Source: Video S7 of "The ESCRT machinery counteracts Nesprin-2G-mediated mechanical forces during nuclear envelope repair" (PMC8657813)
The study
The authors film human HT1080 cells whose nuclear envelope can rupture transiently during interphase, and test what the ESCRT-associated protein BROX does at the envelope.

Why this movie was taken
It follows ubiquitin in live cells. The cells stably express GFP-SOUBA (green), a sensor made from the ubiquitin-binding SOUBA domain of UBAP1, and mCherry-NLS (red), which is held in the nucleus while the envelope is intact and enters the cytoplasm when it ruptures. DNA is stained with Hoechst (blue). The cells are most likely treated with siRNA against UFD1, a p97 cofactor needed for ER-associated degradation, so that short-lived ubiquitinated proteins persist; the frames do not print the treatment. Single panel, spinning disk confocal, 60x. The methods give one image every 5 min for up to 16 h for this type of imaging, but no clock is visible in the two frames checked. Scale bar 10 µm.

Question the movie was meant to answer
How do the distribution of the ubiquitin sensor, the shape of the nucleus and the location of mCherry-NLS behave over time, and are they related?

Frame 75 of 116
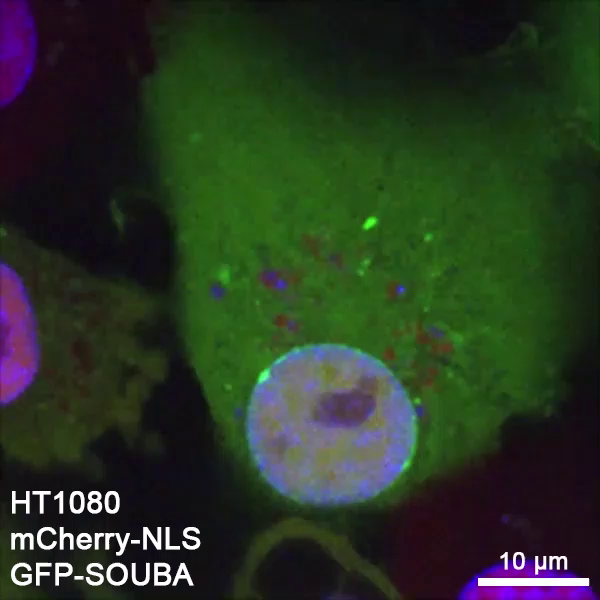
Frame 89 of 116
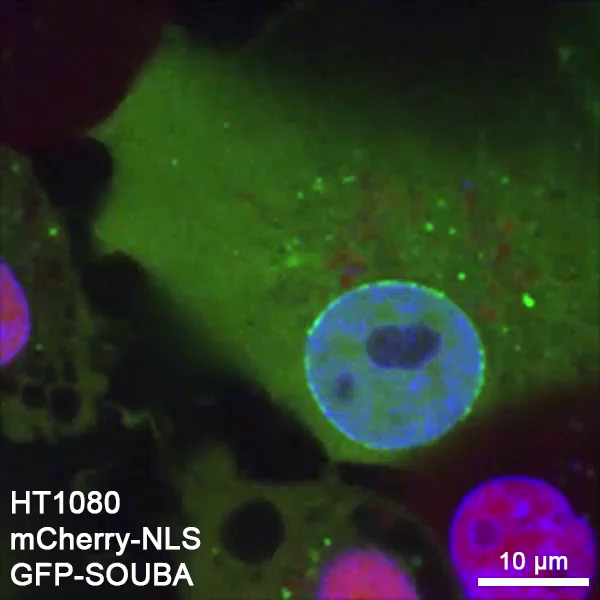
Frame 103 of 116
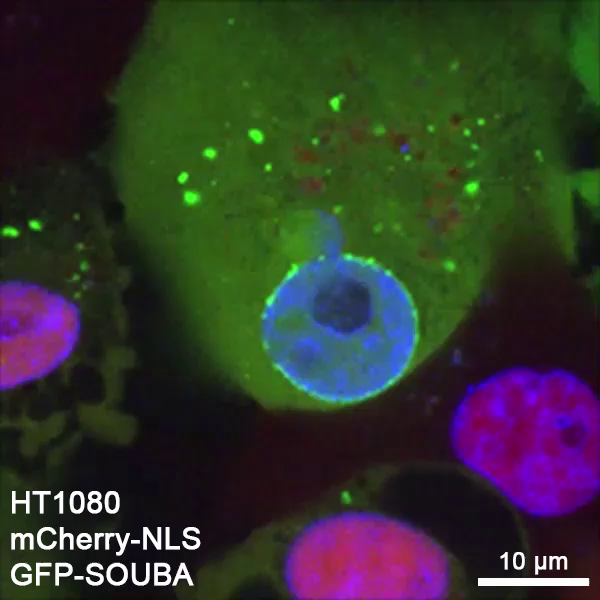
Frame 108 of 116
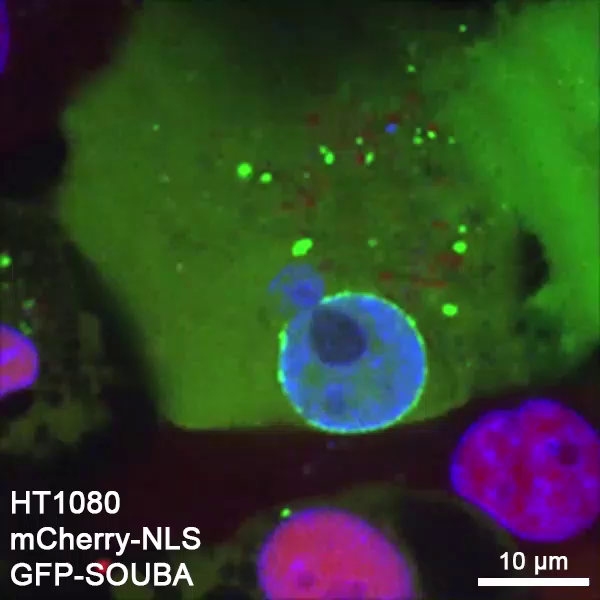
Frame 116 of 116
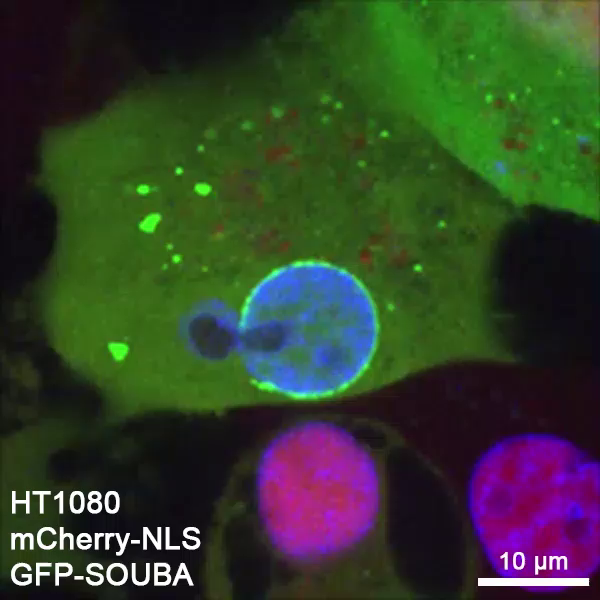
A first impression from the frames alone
The large nucleolus passes through the envelope opening and forms a dumbbell. Seen: a dark, mCherry- and Hoechst-poor body appears inside the bleb by frame 109 and grows as the nucleolar profile inside shrinks, leaving two lobes pinched at the neck at frame 116, with a Hoechst shell around the outer one. Established: nucleoli have liquid-like properties. Inference: it flows through a hole smaller than itself, driven by pressure or by rDNA-attached chromatin already outside. Exporting a nucleolus would put ribosomal DNA and assembly factors in cytoplasm-like surroundings.

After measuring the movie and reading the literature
A nucleolus squeezes out of a ruptured nucleus
In one human cell, with a nuclear envelope that stayed ruptured, a body that looks like the large nucleolus moves through a much narrower neck into a bleb over about 40 minutes and becomes a dumbbell; none of seven smaller bulges in the paper's other movies that were checked did this.

What is missing comes first. This is one event in one cell, in a single plane, with no nucleolar, lamin or rDNA marker. Identity, 3D continuity and cause cannot be tested on the file.

The nucleus loses mCherry-NLS between frames 76 and 84 and does not recover it. About 80-120 minutes later, at frame 100, a Hoechst-positive bleb emerges and grows until 107 with the nucleolus still inside. At 108 the nucleolus points into the gap and a GFP-poor but DNA-bright patch lies outside; from 109 the outer body is also Hoechst-poor. Between 109 and 116 the inner profile falls from 18.2 to 9.2 um2 and the outer rises from 2.2 to 13.5 um2, an estimated 64% of the volume outside at the end (62-75% by threshold). A dark link under about 0.7 um joins the lobes until 115, unresolved in two frames, then 1.6 um at 116, against a starting diameter near 5 um. Rim and Hoechst sharpness do not change across the event. The small second nucleolus stays inside.

So the first reader's observation holds, with onset refined. Several results count against a simple account. Estimated total volume dips by about 40% and only partly returns. Areas are not monotonic at 108-111. The automatic rim-gap measure is unreliable when bright bleb fills the gap, and also reports gaps before the exit. Bleb shrinkage does not predict transfer (rho 0.27, p = 0.49), and most transfer happens while the bleb grows. Chromatin precedes the nucleolus, which suits towing, but towing, pressure, liquid flow and elastic squeezing are all untested. Passage of the nucleolus is the best reading at about 80%; the first reader's mechanism is open.

None of seven smaller hernias in mmc4 and mmc5 contained a nucleolar body, even with a nucleolus close behind one of them. None matches this sensor, treatment or hernia size, so the event may need a large, persistent breach or may belong to a dying cell.

The paper uses the film for ubiquitin and rounding. Fig 4E stops with the nucleolus intact, and Fig S4 shows no exit; the text has no nucleolar passage. Nearest opened work is PMC10112964, fibrillarin in nuclear buds of mouse fibroblasts; live chromatin extrusion through lamina breaks is also known. What remains new is the filmed transit, in one cell, of an unmarked but apparently whole nucleolus. I call it a new case of a known kind. A nucleolar and rDNA label with z-stacks would decide it.

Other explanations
1. Two nucleoli, or one hidden nucleolus rising into the plane: about 10%. For: single plane, estimated total volume dips then rises. Against: anticorrelated areas, dark link, pear-shaped tip.
2. Bleb above or below an intact rim: about 4%. For: no z-stack. Against: rim interrupted at the exit, both lobes and neck in one confocal slice while the nucleus moves.
3. Outer body is a cytoplasmic pocket or vacuole: about 4%. For: no marker. Against: grey level and continuity with the nucleolus, Hoechst shell.
4. Focus or threshold artefact: about 2%. Against: four thresholds agree; rim and Hoechst sharpness constant. For: puncta sharpness varies.
Within the main reading, towing by chromatin versus pressure from the nucleus: not separable. Pressure released by bleb collapse specifically is not supported. Nuclear area falls 156 to 121 um2 between 99 and 116, but only from 124 to 121 during the fastest transfer at 112-116, which does not favour shrinkage as the immediate driver.

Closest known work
Nearest opened: PMC10112964. Fibrillarin in nuclear buds and micronuclei in 5.86% of untreated mouse fibroblasts, proposed expulsion for nucleophagy; in the passages read, immunolocalised spots with no filmed transit. Same: nucleolar material in nuclear buds. Left as new here: a filmed, unmarked, apparently whole-nucleolus transit through a rupture in one HT1080 cell. It cites Salmina 2017 on nucleolar aggresomes exported to cytoplasm, which I did not read and which could narrow this further.
PMC3206950 (opened): live chromatin/double-minute extrusion through lamin B1 breaks with a thin stalk; no nucleolus hit. Same: stalked extrusion. Differs: cargo.
PMC6460388 (opened): review; nucleolar components as nucleophagy substrates, selective macroautophagy of mammalian nucleoli undetermined.
PMC12904361 (opened): piercing nuclear hernia; no nucleol- hit.
PMC11883270 (not opened, abstract): bleb DNA density about half, as in 0.43-0.71 here. PMC6879204, PMC8613291 (not opened, abstracts): droplet-like nucleoli; chromatin network and coalescence.

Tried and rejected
My first draft suggested transfer speeds up with bleb collapses (108 and 116). Tested and dropped: rho 0.27, p = 0.49, most transfer while the bleb grew. Neck widths of checks rejected (threshold too low; locked onto lobe floor) for a check. Nucleus mask of a check swallowed the bleb at 108-110; redone in a check. Strict volume conservation not shown. Red channel too weak and visibly echoing the green rim. First draft said the nucleus had been open over two hours when the bleb emerged; corrected to about 80-120 min. Cytoplasm-like surroundings not shown: bleb GFP-SOUBA reaches 1.39 times nucleoplasm at 107, so the bleb may be partly enclosed.

